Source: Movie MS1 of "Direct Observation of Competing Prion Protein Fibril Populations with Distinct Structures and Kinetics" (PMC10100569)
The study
The authors use single-particle fluorescence microscopy to follow how individual assemblies of recombinant mouse prion protein (residues 91–231) behave when supplied with fresh monomer, varying protein concentration, denaturant and temperature. This is a cell-free experiment.

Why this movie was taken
It is part of the basic description of the assay. Pre-formed amyloid seeds were deposited on the glass bottom of a chamber, unbound seed was removed, and 1 µM monomer was added in 2 M guanidine hydrochloride at 37 °C. Imaging is by total internal reflection (TIRF), which shows only material near the glass. The greyscale signal is Nile Blue (400 nM), a dye that becomes much brighter on binding amyloid. Single panel; one image every 15 min, with a progress bar running from 0 to 47.2 h. Scale bar 10 µm. The yellow labels I, II, III and H were added by the authors at positions of interest and are present from the first frame.

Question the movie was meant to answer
What happens to individual seeds over about two days with monomer, and do they all behave alike?

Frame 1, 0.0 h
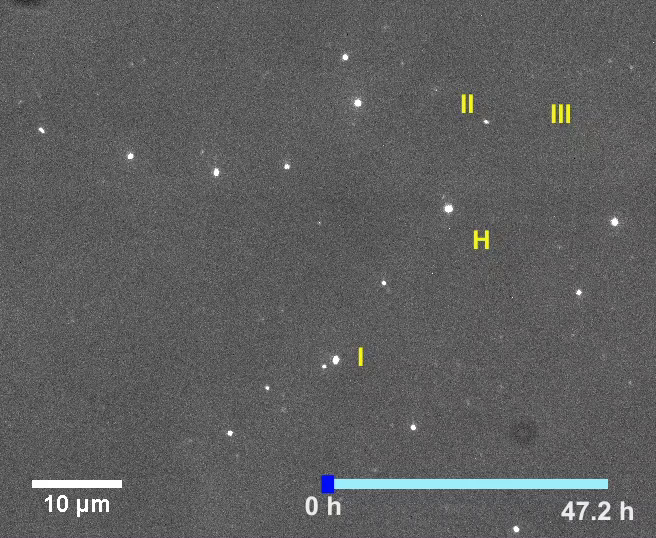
The system is a minimal, cell-free version of prion replication: surface-bound amyloid seeds of prion protein fragment 91–231, bathed in fresh monomer. From other work, the end of an amyloid fibril acts as a template: a monomer docks there, gives up its native, largely helical fold and joins the stacked β-sheets, leaving a new end for the next monomer. Unfolding is a major barrier, so 2 M guanidine and 37 °C probably help by destabilising the native fold without dissolving the amyloid. Nile Blue reports assembled amyloid, while free monomer remains essentially unseen. The experiment asks whether each seed elongates, stalls, changes its growth or gives rise to new assemblies, differences that a bulk measurement would average away.

At time zero the seeds are sparse, with roughly fifteen to twenty distinct assemblies microns apart, so most can be followed individually. Nearly all are compact spots near the optical resolution limit, and none has a resolvable long fibril. They already differ in brightness, probably because they contain different amounts of amyloid or are small clusters; fainter spots may be smaller seeds or lie farther from the glass. Seeds sit near I, II and H, but no clear one accompanies III, so that label may anticipate later material. Growth cannot yet be judged.

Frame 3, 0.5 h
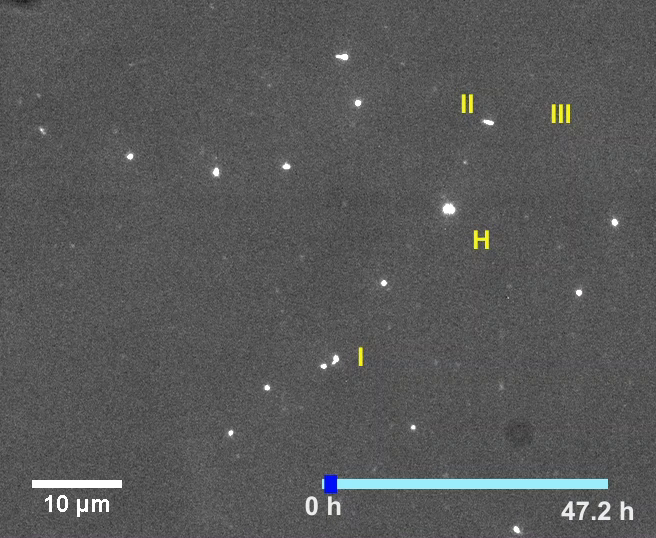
Some seeds have already begun templating monomer, with no long shared lag. The seed beside II has become a short rod about 1.2 µm long. It lengthens mainly at the end toward III while its other end stays almost in place, so addition is probably faster at one end, or the other end is blocked by the glass. At the usual amyloid spacing of about 0.5 nm per layer, gaining some 0.6 µm in half an hour means adding roughly a thousand layers per protofilament.

Seeds differ in both timing and form. The uppermost bright seed stays compact at first, then sends out a short projection in the second quarter hour. The assembly near H brightens and broadens without a clear direction, perhaps because several fibrils grow from one cluster. Near I, the larger seed changes shape and its small companion brightens, while several others barely change. Unresolved growth is possible there. Nothing has assembled at III.

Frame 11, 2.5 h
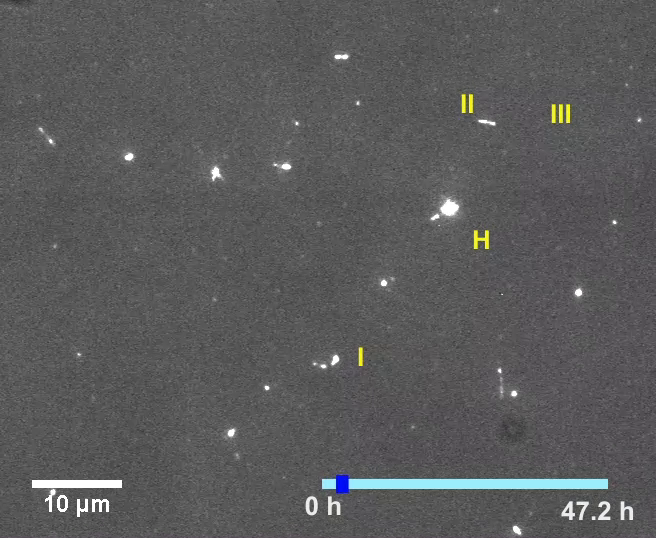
Elongation is proving intermittent and seed-specific, even though every seed meets the same monomer. The fibril beside II reaches about 2 µm by 0.7 h, then barely lengthens, so its ends have probably stalled, perhaps capped by a misfolded monomer or blocked by the glass; monomer is not exhausted, because others keep growing. Its end toward II has also advanced, so the earlier idea of one blocked end no longer holds.

Below H, a barely visible seed grows into a thin, patchy fibril about 3 µm long, mostly by 1.5 h; its fluctuating beads probably reflect uneven dye binding or contact with the glass. The fibril at the far left elongates more gradually. The H assembly broadens first, then sends out a projection from about 1.7 h, while another cluster becomes star-shaped, consistent with several growing ends.

Compact spots that appear abruptly probably landed from solution. Some original seeds dim, but detachment or dye loss could explain that without dissolution. III remains empty.

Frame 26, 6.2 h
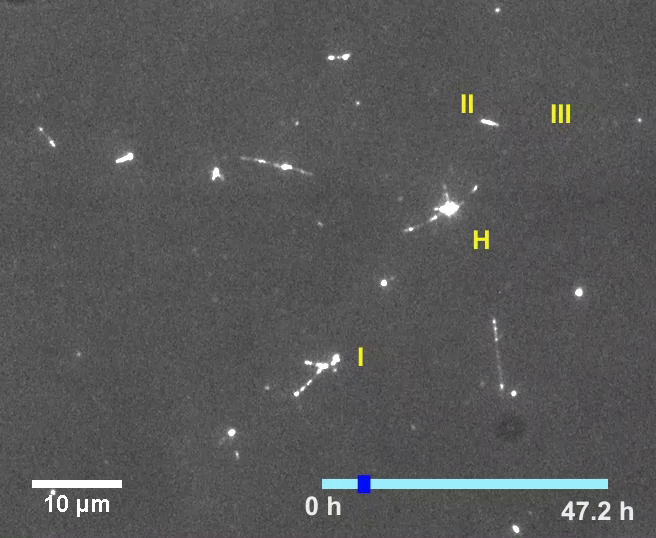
Several seeds have switched from hesitant to sustained elongation, each on its own schedule. The seed left of H, barely extended at 3.0 h, has a left arm some 3 µm longer by 4.0 h, nearly all of it showing within a quarter-hour. That is too fast for steady templating, so part of this arm was probably already built but dim or above the illuminated layer. Its right end adds about 2.5 µm more gradually. The fibril ends about 8 µm long, with thin, unequal arms on both sides of the bright original seed, so both ends template monomer. The fibril below H reaches a similar length but grows almost entirely toward H, with its other end nearly fixed, a polarity that could be intrinsic or due to surface blocking.

The H cluster now has several arms, supporting multiple growing ends; the distal piece seen first at about 3.0 h may be a patchily detected arm or a landed fragment. Near I, the companion sends out one arm by 3.7 h and another by 6.2 h, through branching or a second fibril in the cluster.

II stays near 2 µm, while a long-compact seed at far left has become a rod. Monomer therefore remains available, and stalling is probably a property of individual ends. III remains empty.

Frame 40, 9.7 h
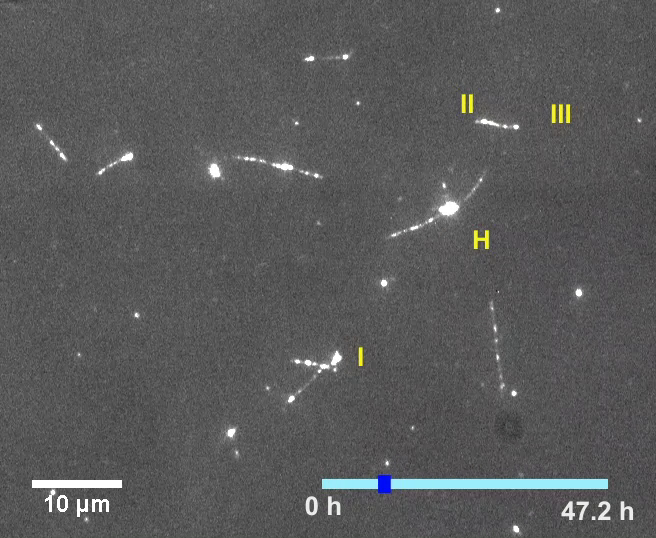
The stall at II proves reversible. After nearly eight hours close to 2 µm, this fibril restarts between 8.5 and 9.2 h and reaches almost 5 µm by 9.7 h, mainly by adding monomer at the end toward III. A permanently dead or glass-blocked end now looks unlikely; a misfolded cap that eventually detaches or rearranges would fit better, though the cap itself is unseen.

Other ends also work in bursts. One arm each at H and I stays nearly still until 8.5 h, then gains 1.5–2 µm by 9.2 h. By contrast, the two far-left assemblies add their 2–2.5 µm by 8.0 h and then pause, so a shared change in conditions does not explain all the timing. The fibril below H keeps creeping forward at one end.

H's upper-right arm now runs almost continuously to its distal piece, favouring a patchily stained arm over a landed fragment. Several compact seeds still show no resolvable growth, and III remains empty.

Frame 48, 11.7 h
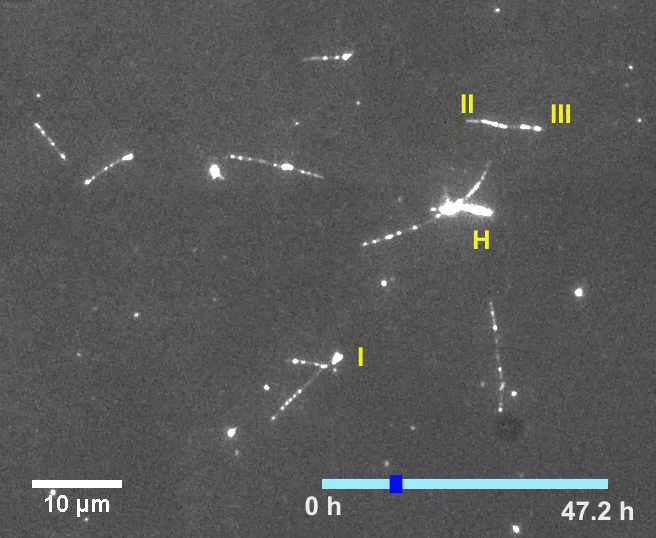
The H cluster now carries a second kind of arm. Between 10.0 and 10.5 h a rod roughly 3 µm long appears on its side, much brighter and thicker than its beaded arms, then lengthens to about 5 µm by 11.7 h. It may be a bundle or a different amyloid packing that binds more Nile Blue. The later extension shows it templating, but its abrupt start leaves landing possible: a similar bright rod touches a seed below I at 10.0 h and is gone by 10.5 h.

The restarted fibril at II nearly doubles to 8.5 µm, adding about 2.8 µm toward III and about 1 µm toward II, so both ends are active. The fibril below H now extends about 2 µm at its previously fixed far end, mostly between 10.2 and 10.7 h, while the end toward H rests, so the suspected fixed polarity looks wrong; its ends seem to switch separately. The lower far-left fibril ends its pause at about 10 h and adds 2 µm. One arm at I grows while its neighbour stays stalled until about 11.5 h. III still has no separate assembly, only II's approaching tip.

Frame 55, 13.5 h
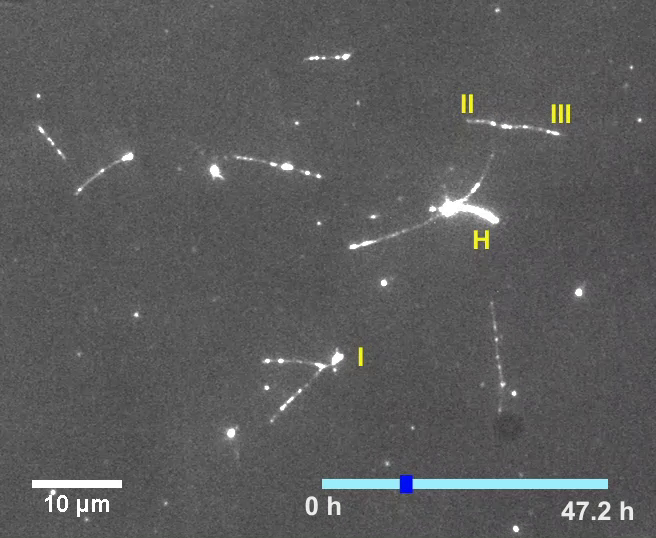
Growth remains controlled end by end, even within one assembly. The fibril between II and III adds about 2 µm at its III-side end, mostly before 13.0 h, while the opposite end pauses; at about 10.5 µm long, its tip now passes beneath III, so III may mark this fibril's path, not a separate assembly. At I, the shorter arm gains some 3 µm before pausing, while the longer one barely moves.

Meanwhile both ends of the fibril below H rest after their earlier burst. Of the two far-left assemblies, one stays still and the other adds about 1.6 µm, continuing the advance that began near 10 h. At the far right, a long-compact seed gains a faint projection reaching about 1.5 µm from its centre, at full length within one quarter-hour at 12.7 h. So sudden a start suggests a short fibril settling onto the glass, not templating alone.

The thick arm at H persists, lengthens by roughly 1 µm and curves, which shows that it is stably held there but not how it arose. Its steady brightness contrasts with the shifting beads on thinner fibrils and the small spots that vanish and return in place. That supports fluctuating dye binding or contact with the glass, not fixed structural knots.

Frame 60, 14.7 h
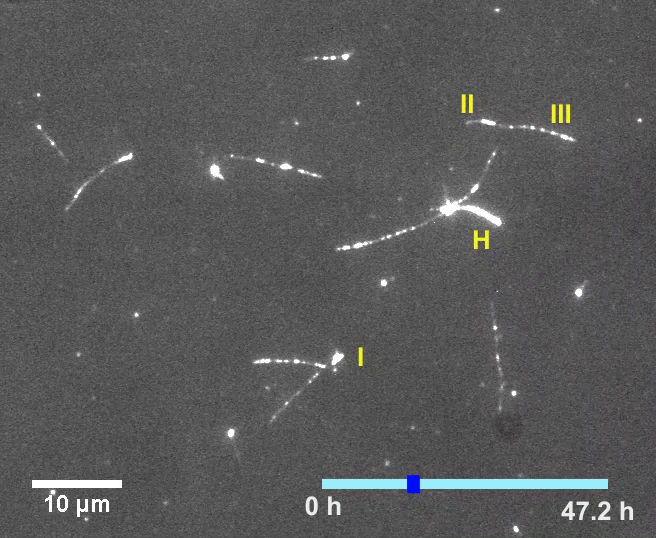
Elongation now shows up as a switch at each end among the thin fibrils, more than a graded difference between them. Three active ends advance at roughly similar rates, about 1.3–1.7 µm per hour: the III-side end of its fibril, now past the label, H's long thin arm, and the lower end of one far-left fibril. Their other ends, or neighbouring fibrils, scarcely move. This suggests that thin growing ends template at broadly comparable speed, and that fibril length mainly depends on how long each end stays active.

The larger seed at I is an exception. It has crept out by only about 0.5 µm since the start, as a stout, unbeaded and very bright body. It could be a bundle or a slower amyloid form.

One thin arm at I holds still until 14.0 h and then gains about 1 µm, while its partner stays paused. The fibril below H and the one left of H are also resting, so monomer supply cannot be the cause. The far-right seed's faint projection stays at about 1.5 µm without lengthening. H's thick arm barely lengthens, so strong Nile Blue signal does not mean faster growth.

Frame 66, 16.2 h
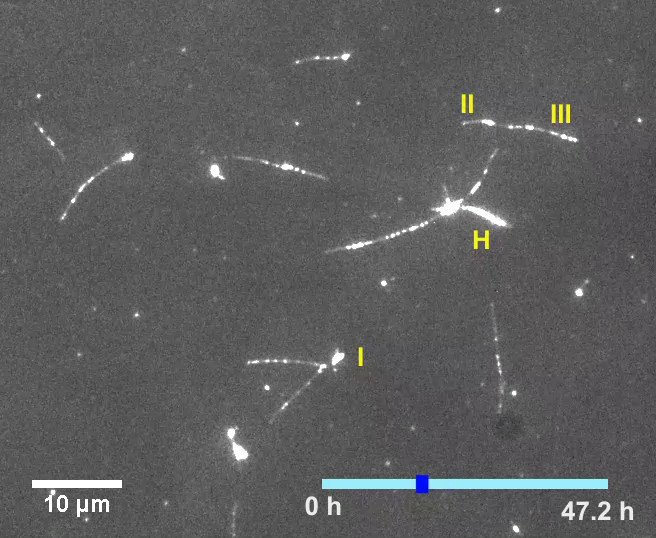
The III-side end, advancing quickly before, now nearly stalls, gaining only about 0.3 µm, while the uppermost fibril and the lower end of the far-left fibril each add roughly 1.2–1.5 µm. H's long thin arm keeps extending but at about 0.9 µm per hour, slower than before. The earlier picture of a simple on/off switch at one shared speed therefore looks too strict; brief unresolved pauses could lower the average. H's thick arm gains about 1 µm.

The most abrupt change is at the seed below I: a bright assembly 2–3 µm long appears beside it between 16.0 and 16.2 h. Active ends here would add only about 0.4 µm in that time, so it probably landed or swung close enough to the glass to be excited. The same seed had a transient bright rod at 10.0 h, so a loosely held assembly above the surface is possible. A thin fibril segment visible farther below from 15.7 h lines up with this seed's faint projection, but continuity is unproven.

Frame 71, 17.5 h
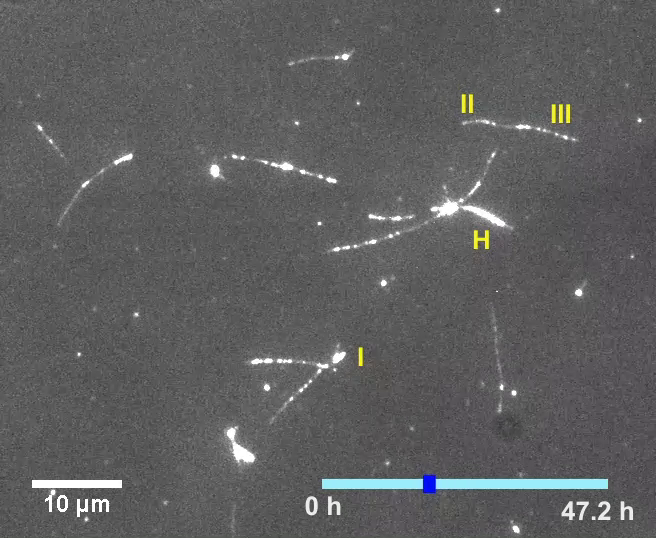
Assemblies long enough to be fibrils are still reaching the surface or its illuminated layer. A beaded fibril about 3.5 µm long appears beside H's long arm between 16.2 and 16.5 h, much faster than any active end could build it. It probably landed from solution, or is an H arm lying above the glass whose outer part has now touched down. It then lengthens to about 5 µm, mainly toward the H cluster; templating at one end or further settling of a hidden arm could explain this.

The fibril left of H ends its rest, adding about 1 µm at its right-hand end, while H's long thin arm, previously active, now pauses. The III-side end and both arms at I also rest, so activity keeps passing between ends.

The bright assembly below I stays in place and spreads by about 1 µm, making it look stably held, unlike the transient rod at 10.0 h.

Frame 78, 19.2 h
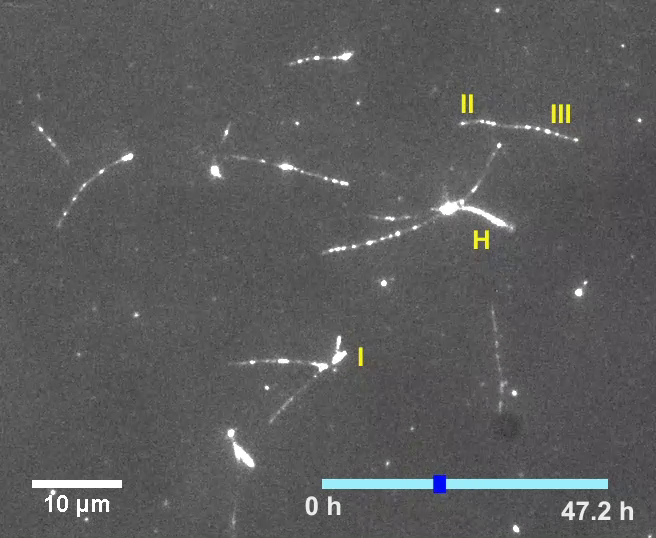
Elongation has passed to other ends. The longer arm at I ends its long rest and adds about 2.2 µm, roughly 1.3 µm per hour, while its diagonal partner stays still; this again fits a shared growing speed with separate pauses. The fibril left of H gains about 1.3 µm at its right-hand end. The II–III fibril rests at both ends.

I's larger seed has slowly become a stout, unbeaded rod, about 1 µm longer than at the start. At under 0.1 µm per hour it templates more than ten times slower than the thin arms beside it, in the same monomer. It also bears a bright projection, clear from 17.7 h, that extends to nearly 2 µm. This could be a bundle or another packing, though a change of form by an existing fibril is not shown.

A bright rod touches the seed below I only at 18.7 h, repeating the 10.0 h visit. That favours a loosely tethered assembly swinging into the illuminated layer, although repeated brief landings remain possible. At 19.2 h a thin segment about 2 µm long appears above the seed left of the H-side fibril, with a dark gap between them, too abruptly for growth alone.

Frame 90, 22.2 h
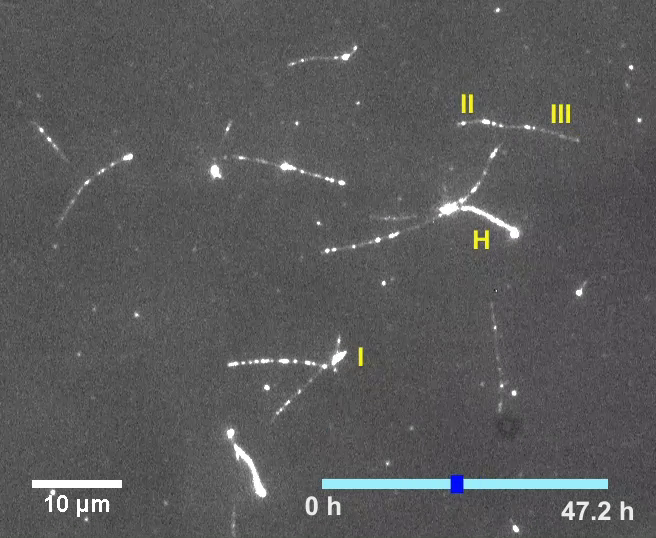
Most visible ends now rest together, a broader pause than before. The II–III fibril, the far-left fibrils, H's long thin arm and both arms at I scarcely lengthen over three hours. Monomer loss could contribute, but chance overlap of independent pauses remains possible. Against complete exhaustion, the uppermost fibril shows about 1 µm of new projection beyond its bright seed by 22.2 h, probably from renewed templating at that end.

The bright assembly below I barely changes until 21.7 h, then reaches some 3 µm farther by 22.2 h, several times faster than ordinary growth. Its outer part probably grew above the illuminated layer and then settled onto the glass, although joining by a landed piece is possible. H's thick arm briefly loses signal at its tip at 21.7 h and regains it, also consistent with a tip moving away from the glass.

I's upper projection dims from about 20.2 h and becomes thin and beaded, so its likeness to H's thick arm no longer holds.

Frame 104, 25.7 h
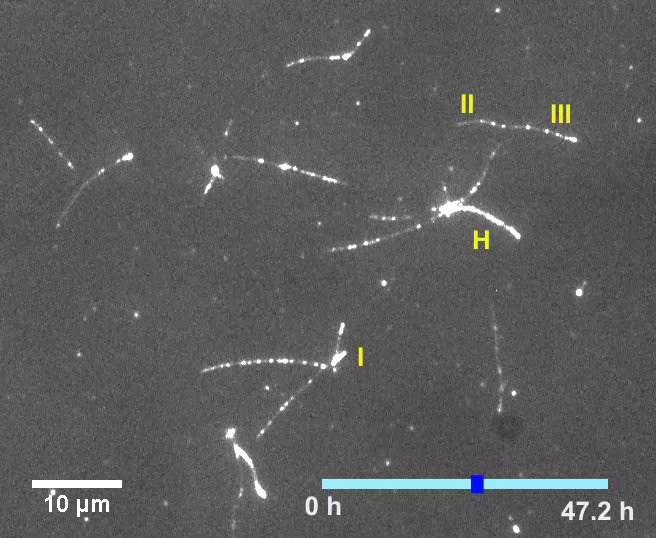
The broad pause ends without any added monomer, so depletion now looks unlikely as its cause; independent pauses probably just overlapped. Restarted ends still template at about the earlier speed. I's diagonal arm gains most of its 2 µm between 23.5 and 24.5 h and then rests, while the longer arm waits until about 24.0 h and then adds about 3 µm by 25.7 h. The uppermost fibril extends its newer projection fairly steadily by over 2 µm. I's upper projection brightens again and gains about 1.5 µm, so its earlier dimming was not dissolution.

The star-shaped seed left of the H-side fibril, which had carried only short stubs since about 2 h, finally sends out a long arm at about 23.5 h, nearly 3 µm by 25.7 h. The responsible end was probably blocked or inactive, not absent. The II–III fibril and H's long thin arm still rest.

H's thick arm and the bright assembly below I become dimmer and more uneven, so the thick arm's signal is less steady than I suggested; dye loss or partial lifting could explain this without dissolution. The thin fibril below I now runs alongside that assembly, making a connection more plausible.

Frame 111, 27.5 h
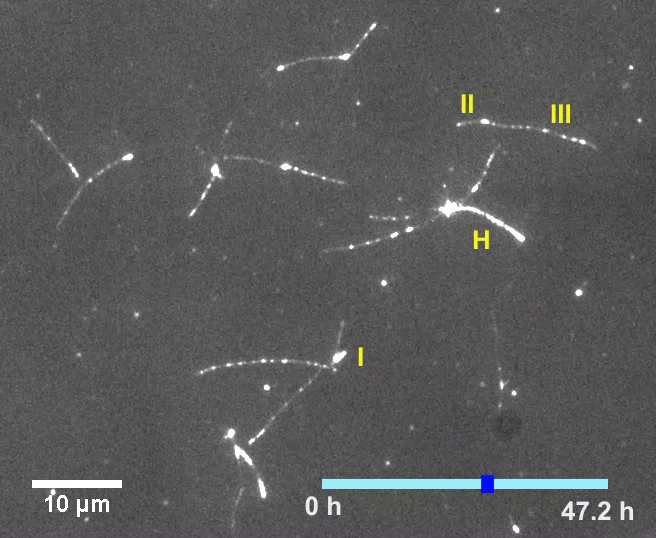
The III-side end of the II–III fibril resumes templating after roughly ten hours of rest. It starts by 26.0 h and adds about 2 µm in all, while the II-side end stays put. An end can therefore stay inactive for many hours and still recover, which fits a rare escape from a blocked state better than permanent inactivation.

The late-starting seed keeps its arm growing, from about 3 to 5 µm. Its rate, somewhat above 1 µm per hour, is comparable to that of early starters, so its long delay did not leave a much slower template. The uppermost fibril gains nearly 1 µm at its upper end and about 1.5 µm at the other, and I's two long arms about 1 µm each, so monomer is still plentiful.

The far-left upper fibril advances by more than 1.5 µm between about 26.2 and 27.5 h, until its tip reaches its neighbour. Contact may now block that end, but an ordinary pause would look the same. I's upper projection and the far-right seed's projection dim without clear evidence of disassembly.

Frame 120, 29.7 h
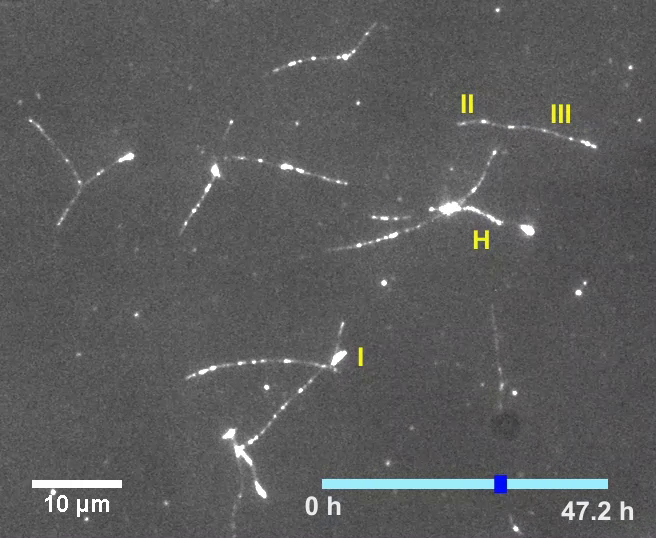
H's thick arm comes apart between 29.0 and 29.5 h, the first clear candidate for fibril breakage. The inner part, still attached to the cluster, stays in place and ends about two-thirds of the way along. The outer part becomes a compact, very bright body about 1 µm from the former tip, with a dim gap of roughly 2 µm between them. Breakage would explain the gap and the displacement together, with the released piece probably curling up or tilting; a middle section lifted out of the illuminated layer remains possible, and a faint signal still spans the gap. In prion biology generally, fragmentation matters because each break creates two new potentially templating ends, but no growth from these ends is visible yet.

Elsewhere, the late-starting seed's lower arm adds about 2 µm, spread over the interval, and I's longer arm about 1.5 µm, mainly after 29.0 h. I's diagonal arm advances about 1 µm to the assembly below. The two far-left fibrils now meet in a Y that formed by collision, not branching. The III-side end rests again.

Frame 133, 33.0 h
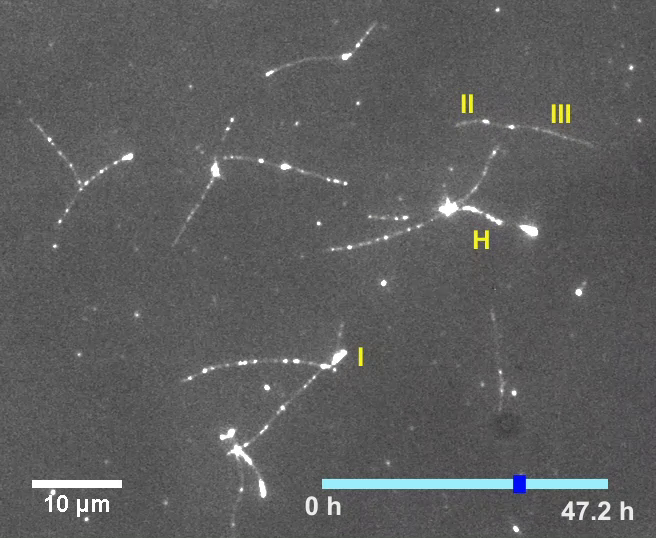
Most ends are resting again, and the H "break" has produced no separate growing fragment. The outer body brightens and swells by 30.2 h, then by 31.5 h becomes a slimmer body in line with the inner arm. It swells again by 33.0 h without drifting away. The gap of roughly 2 µm persists, crossed by a faint signal. A freely released piece would probably diffuse off, so breakage now looks less likely than I suggested; a thick arm with a middle section lifted above the TIRF layer, and an outer part that tilts and settles, fits better, although a broken piece stuck to the glass remains possible.

The bright assembly below I also bends and regains signal across a formerly dark stretch, consistent with loose attachment to the glass.

Among the thin fibrils, the late-starting seed's lower arm gains about 1.4 µm by 31.5 h, then pauses, and I's longer arm adds roughly half a micron early on. The III-side end dims without clearly shortening, so dye or contact changes explain it better than disassembly.

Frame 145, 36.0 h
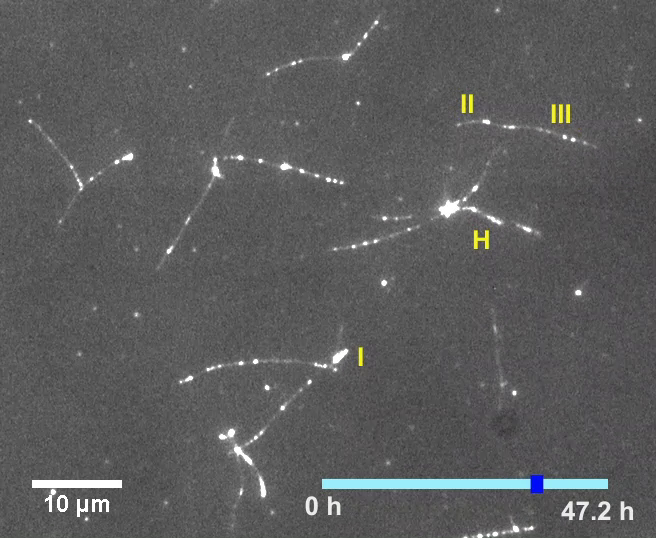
The late-starting seed's lower arm resumes templating after a pause of some 2.5 hours: it restarts slowly at about 33.3 h and has added about 3 µm by 36.0 h. At roughly 1.2 µm per hour it still matches active ends early in the experiment, so neither scarce monomer nor ageing of this end has markedly slowed addition. The uppermost fibril gains a little under 1 µm at its lower-left or upper end combined, I's stout rod begins to creep outward again, and the long thin arms at I and H rest.

H's thick arm swells again at its outer part by 35.0 h, then becomes a dim, slim rod in line with the inner arm by 36.0 h. Its visible outer limit lies only about half a micron farther out than at 33.0 h, so it has not drifted away. This reversible cycle strengthens the case for a tethered arm tilting and settling. The III-side end regains beads along its length, supporting fluctuating signal over disassembly.

At the lower edge, a beaded fibril at least 6 µm long appears between 34.0 and 34.5 h beside a long-compact seed. That is too fast for growth, so it probably landed or settled onto the glass.

